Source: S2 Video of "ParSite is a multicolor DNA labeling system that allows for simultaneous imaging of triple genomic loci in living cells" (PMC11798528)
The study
The authors build a DNA labelling system for living human U2OS cells from a bacterial ParB protein and its short ParS binding site. Versions of ParS (8 copies each) are inserted at chosen genomic loci, and fluorescently tagged ParB versions are expressed to bind them.

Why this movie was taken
It is part of the test of the three-locus cell line, which carries ParSm at S1, ParSc at S2 and a hybrid site at a third locus, S5 (shown in a separate movie). S1 and S2 lie 36 and 89 kb downstream of C3, a natural repeat on chromosome 3 used as reference. Green: C3 (dCas9-GFP with a guide RNA). Red: S1 (mutant ParB-HaloTag, JF549 dye). Blue: S2 (ParB-SNAP, 647-SiR dye). One merged, cropped panel, 50 × 50 pixels; live fluorescence microscopy with z-stacks, channels scanned before z. 11 frames over a stated 66 s; no clock. Scale bar 1 µm.

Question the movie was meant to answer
Where are the red, green and blue signals relative to one another, and does their arrangement change over about a minute?

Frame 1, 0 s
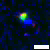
Three points on one stretch of chromosome 3 are tagged in a living U2OS nucleus. dCas9-GFP, directed by its guide RNA, gathers on the natural C3 repeat. Mutant ParB-HaloTag marks ParSm at S1, 36 kb downstream, and ParB-SNAP marks ParSc at S2, 53 kb beyond S1. In bacteria, ParB loads at ParS and spreads onto neighbouring DNA; similar accumulation probably helps eight short sites produce a visible spot here. Chromatin is a flexible, folded polymer jostled by thermal and ATP-dependent forces, so linked loci should stay within a limited distance while their separation and orientation fluctuate. The movie probes that geometry, and whether the two ParB versions mark distinct sites.

At the start, C3 and S1 largely overlap, their centres about 0.1 µm apart, as expected for near neighbours in compact chromatin; loci 36 kb from C3 averaged 0.2 µm from it in earlier U2OS work (PMC11109969). The main S2 signal lies on roughly the opposite side, its centre about 0.5 µm from C3, so S2 is resolved from both. S2 is the farther locus from C3 along the DNA too, but C3 lies between S1 and S2 in projection, so the fibre probably bends back instead of running straight from C3 through S1 to S2. The S2 signal is elongated, possibly through movement during acquisition, though coarse pixels and compression make its shape unreliable. Fainter scattered signals are probably unbound ParB or noise.

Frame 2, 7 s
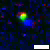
The tagged stretch of chromosome 3 keeps its overall arrangement over these 7 s: S1 still overlaps one side of C3, and S2 stays resolved on roughly the opposite side, with its centre still about 0.5 µm from C3. S1 now extends a little further beyond the C3 focus, but that shift and the one in S2 amount to only a pixel or two, so they are not clear movement. In other mammalian nuclei, loci typically wander by about 0.1 µm over several seconds, held back by the surrounding chromatin and their own fibre. Such constrained jiggling would fit here.

The S2 signal is now rounder, though no smaller, so its earlier elongation need not reflect a stretched fibre. Mutant ParB-HaloTag and ParB-SNAP remain concentrated at separate places, consistent with each staying at its own ParS version. Most faint specks change position, as noise or unbound ParB would, but two recur. Weak ParB-HaloTag signal again lies about 0.4 µm from S2's centre, on the side away from C3. A separate speck more than 1 µm from C3 carries ParB-SNAP with a little signal from the other two channels, which suits a stray fluorescent particle better than a specific ParB site.

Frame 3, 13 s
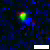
The tagged stretch of chromosome 3 still holds its arrangement, with no clear reorganisation: S1 lies against C3, and S2 remains resolved on the other side, about 0.5 µm from C3. S1 covers about half of the C3 focus and its centre is still about 0.15 µm away, as at 7 s, so the small outward extension seen then has not reversed. Loci 36 kb apart that neither part nor merge over these seconds are as expected for a short tether. The S2 signal has become irregular and shifted by about 0.1 µm, which is too little to separate chromatin motion from noise and coarse pixels.

Mutant ParB-HaloTag still shows no obvious focus on S2, as expected if each ParB version prefers its own ParS. Some weak ParB-HaloTag signal recurs beside S2, about 0.4 µm from its centre, but it is too faint and too far out to call cross-binding. The isolated speck noted at 7 s has faded, as a stray particle moving out of focus or fluctuating background could do.

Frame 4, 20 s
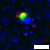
The tagged chromatin remains in the same compact arrangement, with S1 on C3 and S2 resolved on the other side, its centre a little under 0.5 µm from C3. The brightest ParB-HaloTag signal now lies further inside the C3 focus, and S1 covers slightly more of it than at 13 s. The two centres approach by only about 0.03 µm, however, so this could be fibre jiggling, signal fluctuation or pixel coarseness. Weaker ParB-HaloTag signal also reaches further out on the flank away from S2. Through 20 s, S1 has stayed within about 0.1–0.15 µm of C3's centre, which fits constrained motion of loci 36 kb apart and gives no sign of directed separation.

ParB-SNAP at S2 changes outline but barely shifts its centre, so the shape change is no evidence of chromatin remodelling. The weak ParB-HaloTag signal near S2 now sits further from it, which argues against stable cross-binding there. The isolated speck that had faded at 13 s is back in the same place, again with weak signal in all three channels, so it is a persistent spot and not random noise. Faint ParB-SNAP signal does touch the S1–C3 area, but it is no stronger than the scattered specks, which probably reflect noise or unbound protein.

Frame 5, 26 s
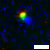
The tagged stretch of chromosome 3 again keeps its geometry: S1 sits on C3, and S2 stays resolved on the opposite side, its centre still about 0.5 µm from C3. ParB-HaloTag covers slightly more of the C3 focus than at 20 s, with S1 still weighted toward the side away from S2. Their centres remain about 0.1 µm apart, below the blur of light microscopy, so nothing shows that the 36 kb between them has compacted further. What has changed is the position of the whole group: since 0 s all three foci have shifted together, by about 0.05–0.07 µm in the same direction. That shared step could be the nucleus or stage drifting, or the surrounding chromatin domain carrying all three loci along.

ParB-SNAP at S2 has lost its sideways extension and tail while staying at the same distance from C3, so those features were probably noise or unbound protein. The weak ParB-HaloTag signal near S2 has disappeared and none builds up on S2 itself, which further weakens the case for stable cross-binding there.

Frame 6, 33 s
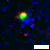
The tagged stretch of chromosome 3 keeps its order, with S1 and S2 on opposite sides of C3. S1 covers a little less of the C3 focus than at 26 s, but their centres are still only about 0.1 µm apart. The small rise and fall in overlap therefore changed the outline more than the distance, as jiggling of a short tether or noise in the ParB-HaloTag signal would.

ParB-SNAP at S2 has changed most: its compact focus is now broader, patchier and reaches the edge of C3, with its centre roughly 0.45–0.5 µm away. C3 stays compact, so movement of the whole nucleus is an unlikely cause. Local motion of S2 during the z-stack or a weak, noisy signal is more plausible than fibre unfolding, since S2 has changed outline before and recovered.

Weak ParB-HaloTag specks reappear beside and beyond S2. The nearer one is again about 0.4 µm from S2's centre, and the other lies where the isolated speck recurred earlier, but none builds up on S2's main signal, so they do not show cross-binding.

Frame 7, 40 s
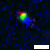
The tagged stretch of chromosome 3 still holds its order, and S2 has regathered: ParB-SNAP is more compact and even than at 33 s, having lost its sideways extension, though a short tail remains. Its centre is still about 0.45 µm from C3. This quick recovery supports the earlier reading that the broad outline came from local motion or weak, noisy signal, not fibre unfolding. S2 still meets the edge of C3, but blurred edges touching do not show contact between the loci.

S1 covers less of C3, leaving more dCas9-GFP signal exposed toward S2. The centres have parted by only about 0.04 µm, to roughly 0.15 µm, and most of that comes from C3 edging toward S2 while S1 stays put. This is within the earlier range, so tethered jiggling or noise could explain it.

Weak ParB-SNAP tints the outer edge of S1 but is no stronger than background. Faint ParB-HaloTag specks lie about 0.4–0.5 µm from S2's centre, while the more distant one vanishes. Signal has now recurred on this outer flank of S2 in most frames, so it may be a weak real accumulation, but it stays beside S2's main signal and does not demonstrate cross-binding.

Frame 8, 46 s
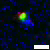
The tagged stretch of chromosome 3 still holds its order, but S1 and C3 overlap more again: ParB-HaloTag now covers most of the dCas9-GFP focus, with a weak rim on the side away from S2. This reverses the exposure of C3 seen at 40 s and resembles the fuller overlap at 26 s. The centres have closed by only about 0.03–0.04 µm, which suits a short, flexible tether jiggling in place. The ParB-HaloTag focus also looks less bright at its peak, but it is broader and its total signal has not dropped, so blurring or spread of the focus fits better than bleaching.

The group as a whole has moved back: all three foci have undone most of the shared shift of about 0.06 µm seen at 26 s, as drift of the nucleus or of a common chromatin domain would allow.

S2 lies slightly further from C3, its centre again about 0.5 µm away, and has lost its tail. This stays within its earlier range, so the fibre is not clearly extending. Faint ParB-SNAP signal flanks C3 and a separate speck lies beyond S2, both probably noise or unbound protein. The ParB-HaloTag specks near S2 at 40 s are gone and only a weak one touches its edge, still no sign of stable cross-binding.

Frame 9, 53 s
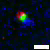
The tagged stretch of chromosome 3 has opened up between its two nearest loci. ParB-HaloTag now covers mainly the rim of C3 away from S2, and most of the dCas9-GFP focus is exposed. The centres sit roughly 0.2 µm apart, a clearer step than any earlier change. Most of it comes from C3 moving about 0.06 µm toward S2, with S1 shifting slightly the other way, while S2 barely shifts and ends about 0.4 µm from C3. Unequal movement of the loci suggests local flexing of the fibre rather than drift of the whole nucleus, though one frame cannot show that the separation will last.

The total ParB-HaloTag signal is now the highest so far and reaches well out on S1's flank, so bleaching does not explain its lower peak at 46 s. ParB-SNAP at S2 is patchier, with no lasting ParB-HaloTag on it.

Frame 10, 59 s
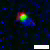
The opening between S1 and C3 has narrowed slightly but persists. ParB-HaloTag signal is again mixed into more of the dCas9-GFP focus, and its brightest part sits on C3's edge, while the outer flank that stood clear at 53 s has dimmed. The centres are still about 0.17–0.19 µm apart, just beyond the range held until 46 s, and S1 remains weighted away from S2. C3 has kept the position it reached at 53 s, so the opening has outlasted a single frame; the small return could be fibre motion, or the ParB-HaloTag signal changing in distribution as the outer part fades.

S2 stays about 0.45 µm from C3. ParB-SNAP there is again broad, dim and drawn out away from C3, much as at 33 s, so it does not show fibre unfolding. Weak ParB-HaloTag appears at S2's far edge, with a speck inside its outline, but none accumulates on the main signal. Faint ParB-SNAP also tints S1's outer flank at background strength. Neither establishes cross-binding.

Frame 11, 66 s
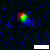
The tagged stretch of chromosome 3 ends the minute in the order it began: S1 against C3, S2 on the far side. ParB-HaloTag covers less of C3 than at 59 s, leaving more dCas9-GFP exposed toward S2, and the two centres sit roughly 0.2 µm apart. This is hardly different from 59 s, so S1 and C3 have stayed slightly further apart since 53 s, without a resolved return in between. S1 itself barely shifts while its outer flank keeps dimming, so changing ParB-HaloTag signal may explain part of the altered overlap.

ParB-SNAP at S2 regains a somewhat brighter core about 0.45 µm from C3, though it remains dimmer than at the start, possibly through bleaching. The ParB-HaloTag speck inside it has gone, and neither ParB has formed a lasting focus on the other's site in this cell.

Throughout, S1 and S2 fluctuated locally without exchanging sides, as expected for a flexible fibre held by its surroundings. Because this is one projected nucleus, it cannot show whether the arrangement is typical.

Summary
Three sites on one stretch of chromosome 3 are held near each other by a flexible chromatin fibre. dCas9-GFP marks the C3 repeat, mutant ParB-HaloTag marks S1 and ParB-SNAP marks S2. In other work, thermal and ATP-dependent forces jostle such fibres while their surroundings limit travel; the small shifts here fit that picture but do not identify the forces.

From 0 to 46 s, S1 overlapped C3, their centres 0.10–0.17 µm apart and varying by a few hundredths of a micrometre, near the measurement limit. At 53 s they opened to roughly 0.2 µm, mainly because C3 moved toward S2, and stayed 0.17–0.22 µm apart to the end. S2 stayed on the other side of C3, about 0.4–0.5 µm from it. All three foci also shifted together by about 0.06 µm up to 26 s and returned by 46 s, which could be drift or shared chromatin motion. ParB-SNAP at S2 broadened at 33 s, regathered at 40 s and was patchier and dimmer late, more likely from weak signal or local motion than from fibre unfolding. Neither ParB built up a lasting focus on the other's site.

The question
Largely answered for this cell. S1 overlaps or adjoins C3, and S2 lies on the opposite side, touching C3's blurred edge but clearly separate from S1. This order holds in every frame; 0, 20 and 33 s show it well. The arrangement changes only in detail: S1 covers much of C3 at 20 s but is offset further outward from 53 to 66 s. No locus swaps sides or leaves the group. Most of the small shifts cannot be told from noise in a coarse projection; the step at 53 s, about 0.1 µm, is the clearest. In the sister movie of S5, where both ParB versions bind one hybrid site, their signals coincide within 0.1 µm in every frame and within about 0.04 µm on average, so a fixed offset between the ParB channels is unlikely to create the S1–S2 separation if the alignment was the same. The C3 channel has no such check. One nucleus followed for a minute does not establish a typical geometry.

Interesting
1. In projection, S1 and S2 lie about 0.55–0.7 µm apart, farther than C3 and S2, although less DNA separates them (53 against 89 kb). In earlier U2OS work with insertions 36 and 89 kb from C3, the 53 kb pair lay 0.02–0.44 µm apart (mean 0.21), and C3 and the 89 kb site averaged 0.40 µm (PMC11109969). The S1–S2 distance here is thus unusually long, and the fibre may fold so that C3 sits between them. Confidence is moderate for the long distance, low for the fold. Bead-corrected 3D distances in many cells, with dyes swapped, would test it.

2. Weak ParB-HaloTag signal recurs about 0.4–0.55 µm from S2's centre, on its outer flank, in six of the first seven frames, clearly above background, and is absent at 26 s and faint or absent after 40 s. Weak signal also often flanks S1 on the side away from S2. These could be ParB on a replicated sister locus, ParB spread along DNA, slight binding near S2 or unbound clusters. Confidence is low. Natural ParB versions tested earlier discriminated poorly between ParS sites (PMC11109969), so a cell line carrying only ParSc would test binding near S2; a spreading-deficient ParB and a cell-cycle marker could separate the rest.

3. S1 and C3 are farther apart from 53 s than before, largely because C3 shifted toward S2. Overall loss of ParB-HaloTag signal is not the cause, since its total was highest at 53 s, but a change in its distribution could contribute. Slow fibre relaxation is another possibility. Confidence is low. Longer 3D tracking, with fixed cells to measure localisation error and bleaching, would test it; ATP depletion could then probe whether active forces contribute.

